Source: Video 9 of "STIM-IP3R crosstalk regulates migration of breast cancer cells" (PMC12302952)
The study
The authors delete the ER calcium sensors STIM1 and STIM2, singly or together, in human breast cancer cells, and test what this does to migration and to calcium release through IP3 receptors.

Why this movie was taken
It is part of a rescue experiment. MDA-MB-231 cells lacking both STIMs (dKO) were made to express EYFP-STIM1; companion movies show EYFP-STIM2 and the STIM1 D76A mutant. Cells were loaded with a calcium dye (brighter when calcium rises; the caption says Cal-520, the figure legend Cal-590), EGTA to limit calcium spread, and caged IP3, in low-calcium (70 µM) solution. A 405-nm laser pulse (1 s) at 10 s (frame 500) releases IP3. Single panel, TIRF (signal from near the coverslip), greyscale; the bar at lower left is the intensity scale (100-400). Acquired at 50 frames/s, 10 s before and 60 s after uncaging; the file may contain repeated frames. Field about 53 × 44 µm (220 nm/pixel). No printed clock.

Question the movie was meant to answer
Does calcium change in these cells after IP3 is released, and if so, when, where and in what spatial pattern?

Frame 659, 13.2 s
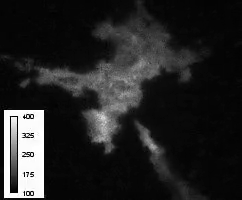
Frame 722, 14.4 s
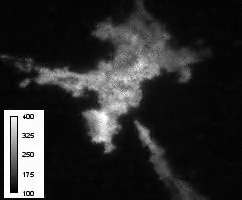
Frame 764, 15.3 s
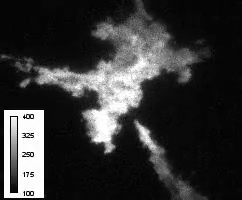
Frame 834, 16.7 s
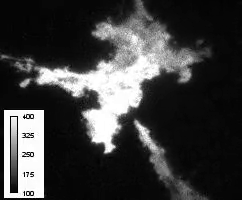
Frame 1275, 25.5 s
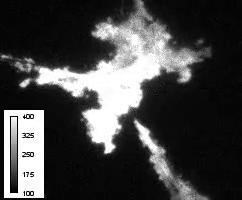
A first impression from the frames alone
The EYFP-STIM1 cell responds far more strongly than the wild-type example, so the rescue overshoots. This cell reaches at least five to six times its resting level. According to the notes, the dKO cell stayed within about 7% of rest and the wild-type cell also had no large rise, while EYFP-STIM2 and D76A cells did. D76A disrupts the luminal calcium-sensing site (established knowledge), so a large D76A response would suggest that normal sensing of ER calcium by the added STIM is not required. That is inference. Overexpression, a fuller ER, resting store-operated entry or a different uncaged IP3 dose could each enlarge the response. One cell per condition cannot decide.

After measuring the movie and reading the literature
Restored STIM1 gives larger calcium rise than wild-type
One double-knockout cancer cell given back STIM1 brightened about six-fold after IP3 release while one wild-type cell brightened about 14%; the paper already plots this contrast in averages, and whether excess STIM1 causes it has not been tested.

The tests that would decide the cause cannot be run: the files contain no EYFP channel, no EYFP-only cell and no matched IP3 loading. What can be checked is the size of the response, in one cell per condition.

When IP3 is freed, calcium rises throughout this one EYFP-STIM1 cell. Mean brightness reaches 5.9 times rest at 21 s. Almost half the pixels clip; unclipped ones give about 7. The one wild-type and one double-knockout cell reach 1.14 and 1.13. The STIM2 cell (5.3) and one D76A cell (4.8, slower) resemble the STIM1 cell, but a second D76A cell at the field edge did not respond. With the 100-count display floor kept, 5.9 becomes 2.4; the order is unchanged. The STIM1 cell also has the smallest footprint of those measured, so shape is not controlled.

The source paper already contains this contrast. Means are about 1.15 for wild type (n = 15) and 1.85 for STIM1 (n = 19), 1.7 for STIM2 and 1.25 for D76A. Its Discussion says the shift is absent in most wild-type MDA-MB-231 cells and suggests lower STIM expression and activity than in rescue cells.

'Overshoot' is partly supported. Store-operated entry also exceeds wild type, about 1.0 against 0.4 ratio units, in separate experiments. Against a simple dose rule, single knockouts exceed wild type with less total STIM, and STIM2 gives strong release with weaker entry. A double knockout with STIM1 alone is closer to S2KO than to wild type, so isoform balance may explain part. Dyes differ between figures by the legends. No rescue-cell STIM blot was found; the cited panels compare two parental lines. Whether published ratios keep camera offset was tested through puff amplitudes and stayed undecided.

A fuller ER is contradicted on average: STIM1 lowers releasable calcium by about 40% and D76A by 70%. Wild-type cells respond to uncaging without EGTA, so they lack neither receptors nor stores. Residual entry in 70 uM calcium, and loading differences, remain possible.

The D76A inference is narrower than stated. A constitutively active STIM1 permits a late rise, but its mean response is small, and the authors say the puff-to-global transition is not restored. Low stores could explain the missing puffs, since partial depletion suppresses them but spares global release (PMC7253181). It does not show that sensing is dispensable.

The finding is real, already plotted and discussed, and its cause is untested.

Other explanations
Probabilities overlap; causes can combine. 
1. Isoform balance rather than dose (about 45%): dKO + STIM1 has one isoform, like S2KO. FOR: S1KO ~1.4 and S2KO ~1.28 exceed WT; the authors' model puts the lone isoform near threshold; migration falls in both single knockouts and in both rescues (Fig. 2). AGAINST: EYFP-STIM1 ~1.85 exceeds S2KO, across dyes. 
2. Dye and normalisation (about 35% as a substantial contributor to size, 5% as whole cause): legends give Cal-590 for Fig. 6 and Cal-520 for Fig. 5; captions say Cal-520. Methods do not mention black-level subtraction. My test was mixed: the 12 strongest WT sites have puff amplitudes 0.69-1.54 subtracted and 0.09-0.45 with offset kept; Fig. 5F's spread looks nearer the subtracted values, whereas Fig. 6D's STIM1 trace, ~1.85 F/F0 above rest (by eye), is nearer the offset-kept movie. Sampling every sixth frame misses puff peaks. Undecided. AGAINST as whole cause: dKO control within Fig. 6 stays ~0.97-1.0. 
3. Example selection (about 70%): D76A mean is ~1.25 while its movie gives 4.8 subtracted or 1.68 offset-kept, above mean either way; WT movie equals its mean only if subtracted. Single LM2-4 cells span about 1 to 8. 
4. Fuller ER (about 3%): on average contradicted; Tg-releasable Ca2+ is down ~40% with STIM1, ~70% with D76A, unchanged with STIM2, relative to dKO. 
5. IP3 or EGTA loading, or cell shape (about 20%): not measurable here. WT cells do rise to ~2.15 without added EGTA, so WT lacks neither receptors nor stores. 
6. Residual SOCE (about 8%): 70 uM Ca2+ was chosen to avoid it; not excluded. 
7. Flash artefact (<2%): rise continues >10 s after the pulse; absent in WT, dKO and one D76A cell. 
8. Changed IP3R level (about 5%): knockout blots show no large change in MDA-MB-231 (Fig. S3B); rescue cells not blotted.

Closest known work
Nearest is the source, PMC12302952 (opened): same cells, same contrast, same suggested reason. Left as new: only the explicit label 'overshoot' and the note that the expression claim lacks a rescue blot in the figures I opened; no new biology. 
PMC4266619 (Beliveau 2014, opened in passages): STIM1 knockdown dampens IP3R-dependent Ca2+ release in bovine aortic endothelial cells, STIM2 does not; same direction, loss rather than re-expression, and there STIM2 is minor. 
PMC7253181 (Lock and Parker 2020, opened in passages): global IP3 signals are mostly diffuse; partial ER depletion suppresses puffs while peak is kept; STIM not manipulated. 
PMC6125598 (search opening only): IP3R associates with STIM1 after IP3-driven depletion and enhances SOCE. 
PMC7958290 (search opening only): relative STIM1/Orai1 concentrations matter; concerns entry.

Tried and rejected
Clipping as cause: rejected, it lowers the peak. Display scale: ratios are background-subtracted. Duplicate kept frames: none. Puff counts by threshold (10-16 s: v9 117, STIM2 63, D76A 1, WT 3, dKO 14): early order broadly like Fig. 6H, but later counts are inflated by noise in bright cells and even early counts are during a rise, so not used. Offset test by puff amplitude: mixed, no conclusion. Blot check for STIM level in rescue cells: none found. Searches for STIM overexpression and IP3-evoked release gave no closer paper.

